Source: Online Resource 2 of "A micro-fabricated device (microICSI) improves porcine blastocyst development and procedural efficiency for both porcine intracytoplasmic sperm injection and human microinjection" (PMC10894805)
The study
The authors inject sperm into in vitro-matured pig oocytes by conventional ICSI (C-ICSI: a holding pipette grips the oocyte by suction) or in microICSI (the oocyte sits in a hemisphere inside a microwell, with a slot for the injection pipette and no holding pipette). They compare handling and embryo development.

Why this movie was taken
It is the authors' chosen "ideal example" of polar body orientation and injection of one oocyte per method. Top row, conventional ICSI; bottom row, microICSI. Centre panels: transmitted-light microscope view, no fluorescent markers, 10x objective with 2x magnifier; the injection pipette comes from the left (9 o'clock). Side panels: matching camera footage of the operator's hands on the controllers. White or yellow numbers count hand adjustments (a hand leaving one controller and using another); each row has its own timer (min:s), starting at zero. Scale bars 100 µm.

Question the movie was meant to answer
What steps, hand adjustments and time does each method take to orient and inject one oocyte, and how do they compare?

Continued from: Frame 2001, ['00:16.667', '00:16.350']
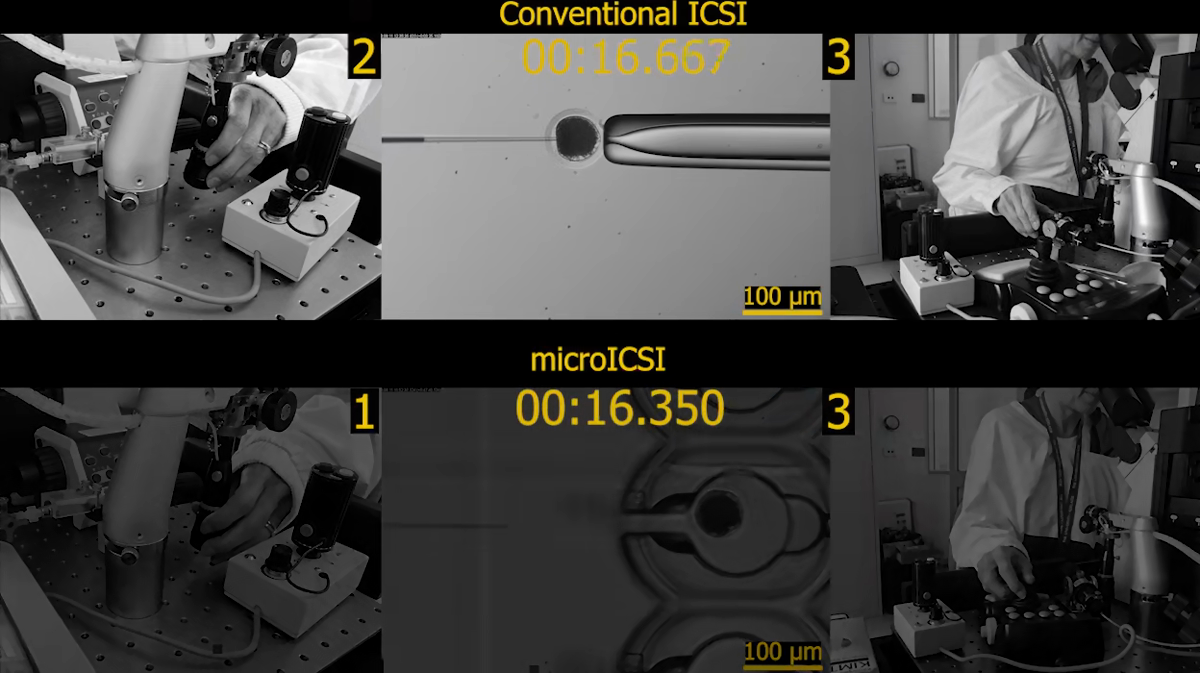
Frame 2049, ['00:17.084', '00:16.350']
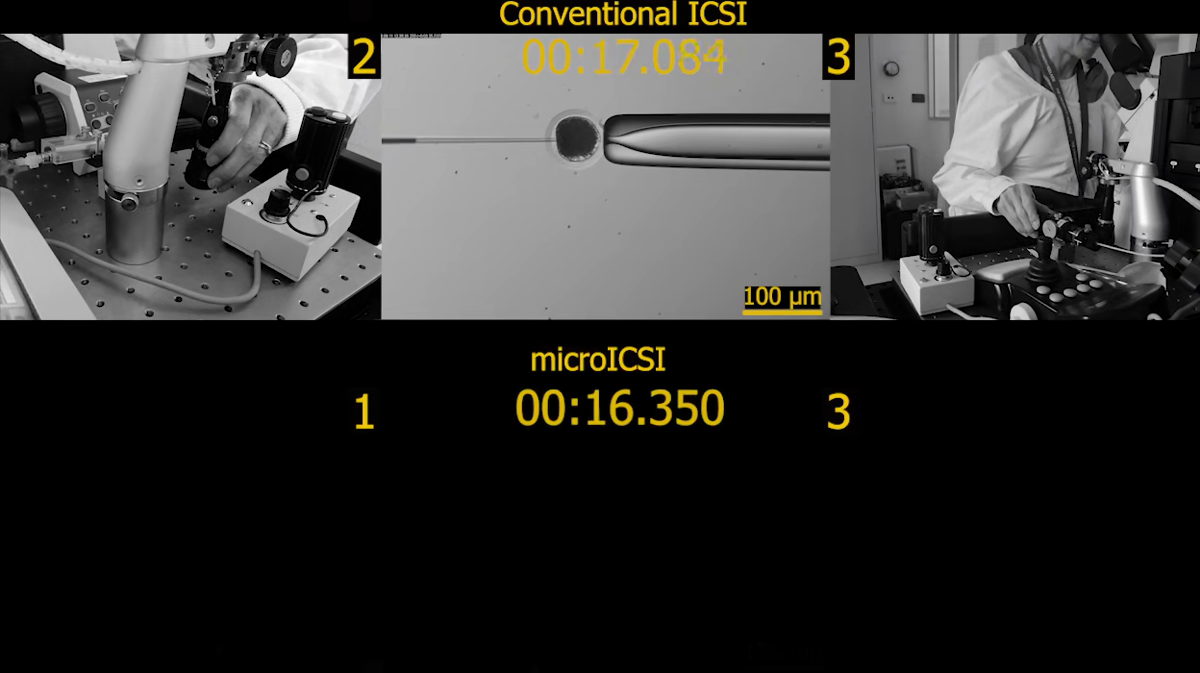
The conventional oocyte stays held at the pipette mouth and does not visibly change over these 0.4 s, but the delivery stroke is over: the dark column in the needle draws back from the cell by about a sixth of an oocyte diameter. The opaque ooplasm hides the tip, so two readings fit. The operator may be starting to ease the needle out, carrying the column with it, or may be applying slight suction to stop the outflow. It is not the membrane-breaking aspiration, which came earlier, when granular ooplasm streamed well up the needle; nothing granular enters now. The zona and ooplasm do not follow the movement noticeably, as expected with suction still holding the far side. The counters stay at 2 and 3.

The microICSI row has finished fading to black, so it says nothing further about that oocyte; its final values remain 16.350 s, with counters at 1 and 3.

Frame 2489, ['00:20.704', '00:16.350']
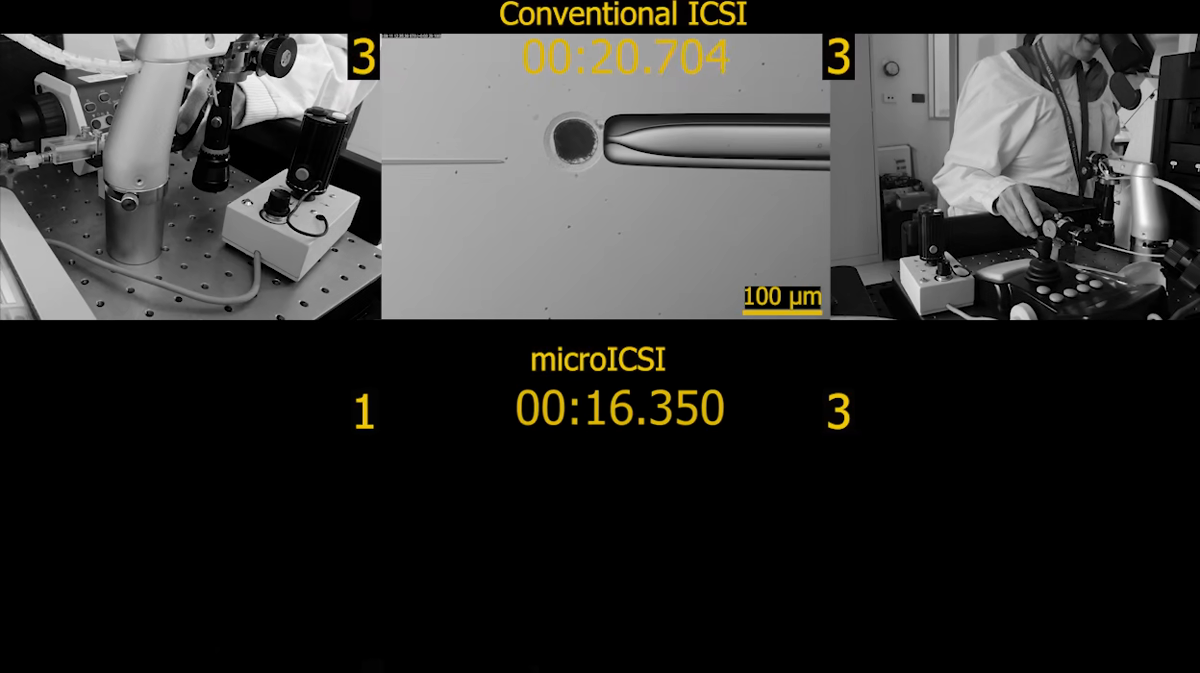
The needle leaves the conventional oocyte, and suction keeps the cell in place while it does. The needle first slides slowly back and slightly sideways until its tip appears at the near edge of the ooplasm; the dark column recedes with it, so the retreat I noted before was probably this withdrawal, not suction. The ooplasm is carried slightly sideways with the shaft and springs back when the tip clears the zona at about 18.4 s, showing that the needle had been lodged in the cell. It then stops less than one oocyte diameter away. In microICSI the oocyte travelled with the needle until the slot stopped it; here the hold prevents that drag.

The ooplasm stays dark with no visible leakage, so the puncture has probably closed. Its near side does not round up: it remains flattened, with a wider gap beneath the zona, perhaps because the cortex relaxes slowly after the indentation. The left-hand counter reaches 3 as the operator takes another control, and at about 20.4 s the oocyte suddenly shifts a little away from the mouth, so the holding suction has probably just been released. The polar body and any sperm remain unidentifiable.

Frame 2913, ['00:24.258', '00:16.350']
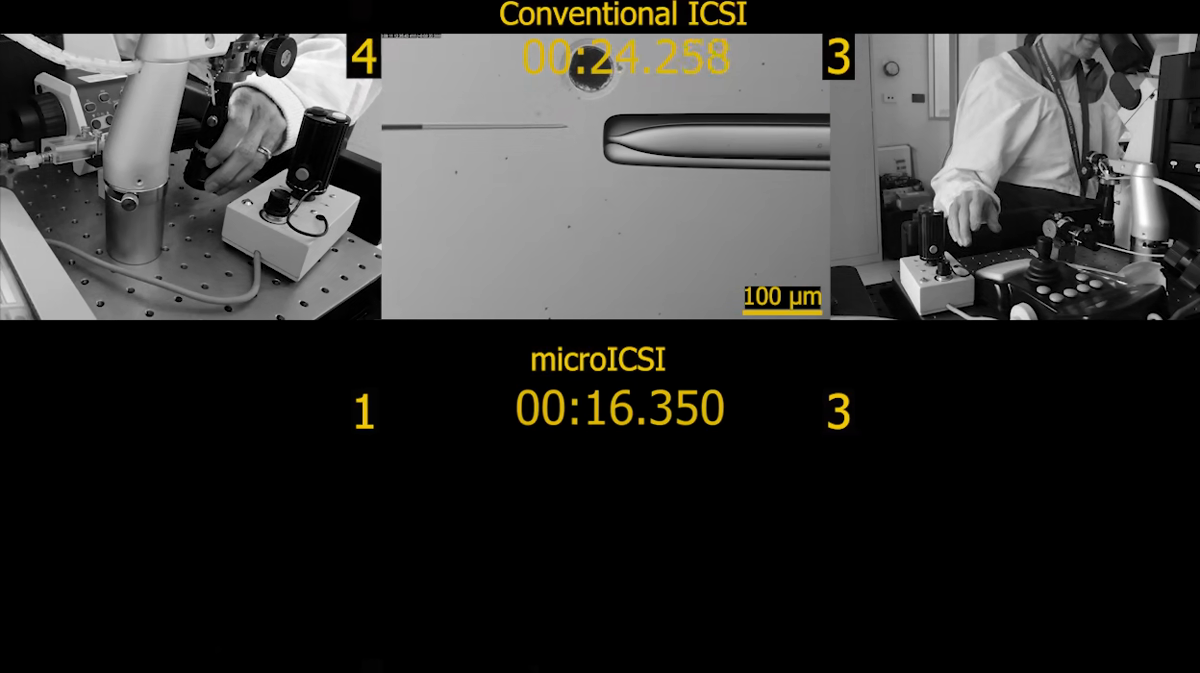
The conventional oocyte is pushed away from the holding pipette, confirming that suction no longer holds it. For nearly two seconds it stays almost where it was while the operator reaches for another control, bringing the counters to 4 and 3. The needle then returns beneath the cell, touches the lower zona and rises against it. Within about 0.6 s the oocyte moves well over one diameter sideways, with the tip at the edge of its zona through most of the move, so the push itself explains the displacement. The gap seen at the end opens only when the needle backs away afterwards; outflow from the holding pipette is not needed.

The oocyte moves as one unit, without staying attached to the glass, and the visible ooplasm stays dark without leakage, as expected if the puncture has closed. Because penetration, ooplasm aspiration and fluid delivery came before, this is clearing of the injected cell and not a new orientation step. The polar body remains unidentified, and the clock overlay now covers much of the cell.

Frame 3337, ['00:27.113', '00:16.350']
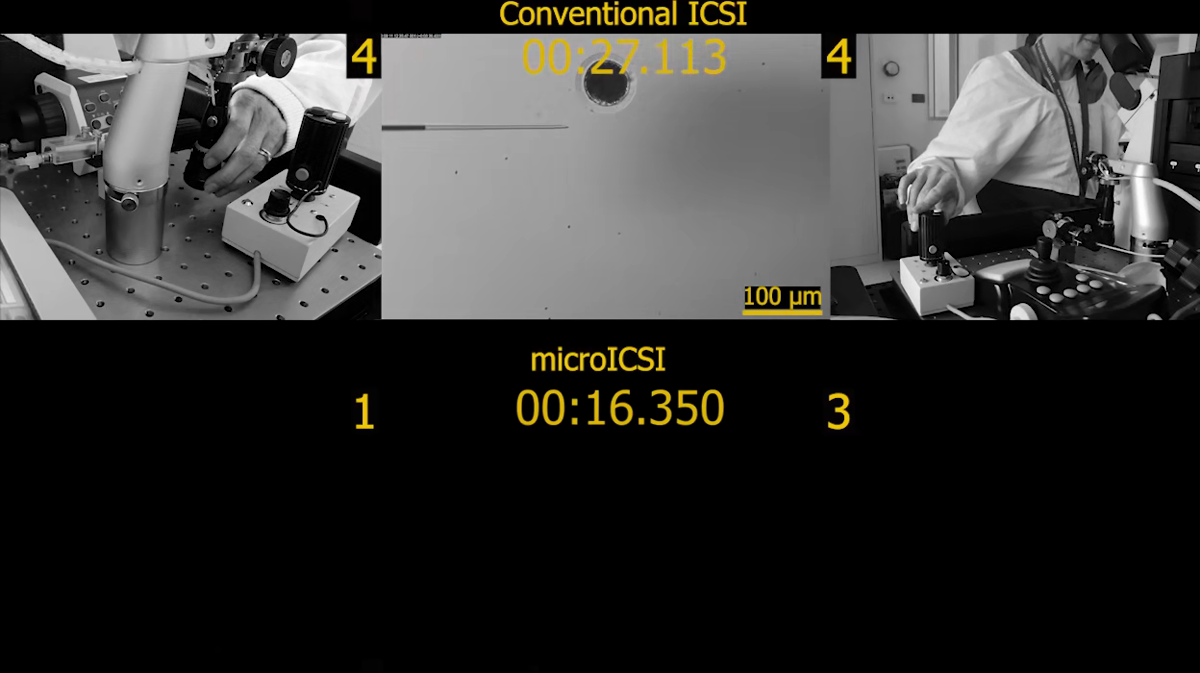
The conventional oocyte now lies free, and the authors count its procedure as finished: the timer has stopped at 27.113 s, with counters at 4 and 4. The right-hand counter reached 4 as the operator took the holding pipette's control and moved it out of focus. The oocyte followed by about 40% of its diameter, mostly while the pipette was moving, then stopped without anything touching it. Medium flowing into the vacated space probably carried it, showing that no hold remained. The needle stayed still.

The ooplasm is dark and looks rounder than just after the needle left, though rotation could show it from another side. It sits within the zona without visible leakage, although it had been indented, pierced and partly aspirated; a resealed oolemma would explain this. Neither sperm nor polar body was identifiable.

The microICSI oocyte needed 16.350 s, with counters at 1 and 3, having no holding pipette to position or clear. Each method has only one chosen example, and activation or development cannot be judged here.

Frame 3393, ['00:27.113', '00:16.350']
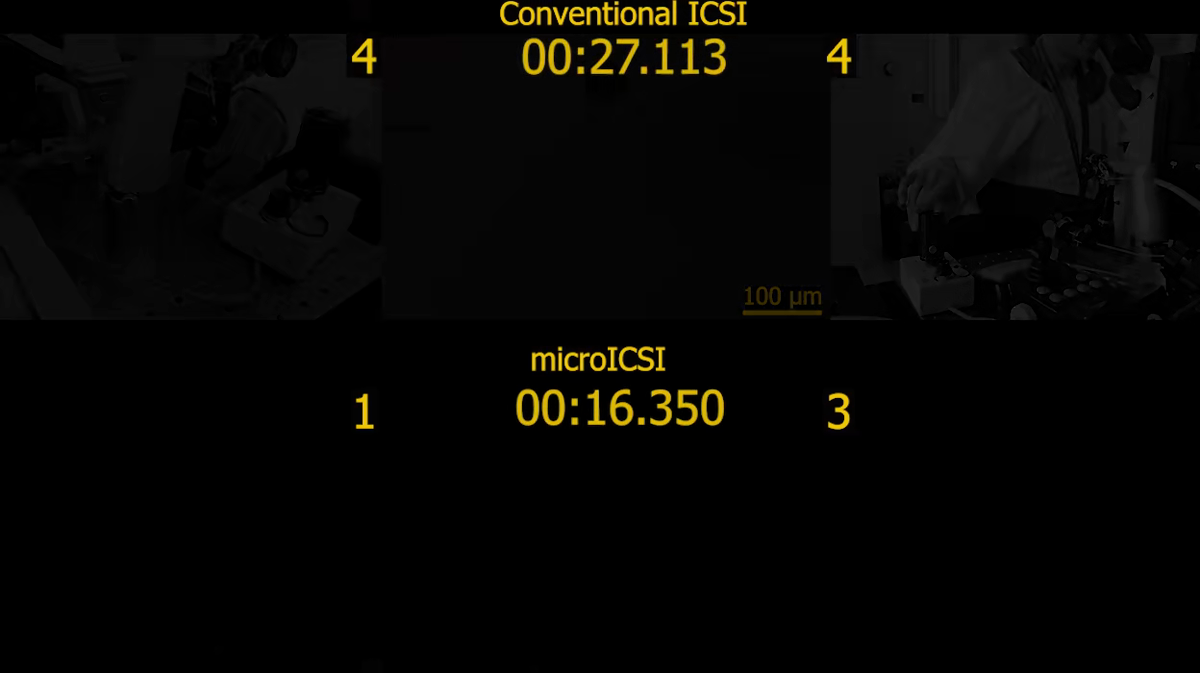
The conventional oocyte shows no further response: it keeps its place near the idle needle, dark and round within its zona, until its row fades to black. The darkening is an edit, and with the timer stopped at 27.113 s the picture may be frozen too, so this stillness cannot show how the cell tolerated the procedure.

The final counters read 4 and 4 for conventional ICSI and 1 and 3 for microICSI, so in this pair the microICSI oocyte was handled in about 40% less time with half the counted adjustments. Since every counter started at 1, six changes happened on screen in one row and two in the other. The likely reason is mechanical: a well and slot replaced a suction hold that had to be brought up, used and cleared. Both oocytes were penetrated and had ooplasm drawn in and returned; sperm release and spindle position remain inferred. Whether either one activates would show only later, as a second polar body and then pronuclei over the following hours.

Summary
A metaphase II pig oocyte must be held against the needle until its elastic zona and oolemma give way, and held again while the needle leaves. Conventional ICSI does both by suction. The holding pipette captured the free oocyte by about 5 s. The needle met the zona at 8.1 s, shortened the ooplasm by about 20%, and the cell then recoiled as the coat gave way at 8.6 s. Granular ooplasm was drawn up the needle from 12.4 s and returned by 15 s, fluid was expelled around 16–16.5 s, and the needle left at 18.4 s. Suction was probably released at 20.4 s, the cell was pushed clear at 23 s, and the timer stopped at 27.113 s.

In microICSI, the needle slid the oocyte into the far pocket by 2.1 s. Against that wall it indented the cell by about 15% and broke through at 5.1 s. Ooplasm was drawn in from about 7 s and returned by about 10.2 s. The lodged needle then dragged the oocyte back until the slot stopped it, came free by 14.1 s, and pushed it back into the well; the timer stopped at 16.350 s. Thus the wall resisted pushing and the slot resisted pulling.

Both oocytes kept dark, compact ooplasm inside the zona, without visible leakage. Ooplasm entering the needle makes membrane breakage very probable (PMC7653966). Sperm release was not seen, and neither polar body was identified.

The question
The movie answers this partly. Handling and time are clear. Conventional ICSI required bringing up the holding pipette, gripping, penetration, aspiration and injection, withdrawal, release and clearing: 27.113 s, with counters at 4 and 4. MicroICSI required seating, penetration, aspiration and return, stripping at the slot and moving the stage: 16.350 s, with counters at 1 and 3. That is about 40% less time and four counted adjustments instead of eight (two changes on screen instead of six). The frames at 0, 5.1, 8.6, 9.0, 13.6, 14.1, 18.4 and 27.1 s show this.

Orientation is not resolved: surface landmarks show almost no turning while either cell is first seated or gripped, and a cut in the microICSI row at 3.1–3.6 s could hide some. The exact moment of sperm release is not resolved either. One chosen "ideal" oocyte per method cannot show typical performance, and neither development nor survival was tested. The printed scale bar makes the oocytes half the size given by another movie of the paper, so absolute distances are unsafe.

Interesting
1. Both oocytes recoiled within 0.1–0.2 s of peak indentation, yet the conventional near side stayed flattened for seconds, even after the needle left. The recoil is clear; the slow part may be viscous relaxation of the cortex or ooplasm lost beneath the zona. A membrane dye with measured needle force would separate these.

2. The conventional needle drew ooplasm about twice as far back as the microICSI needle did, measured outside the cell. Confidence is high that granular material moved in and out of both, but one oocyte each cannot link this to the method. Larger aspiration might disturb membrane or spindle. Measuring aspirated length across many injections, then survival and spindle integrity, would test it.

3. The microICSI oocyte was dragged nearly two diameters by the needle while fluid in the needle flowed toward the cell, so friction on the lodged shaft is likelier than suction. The slot then stripped it off; in conventional ICSI the hold prevented such travel. This pull might strain the cortex or spindle. Recording needle pressure while imaging live-labelled chromosomes and spindle would test this.

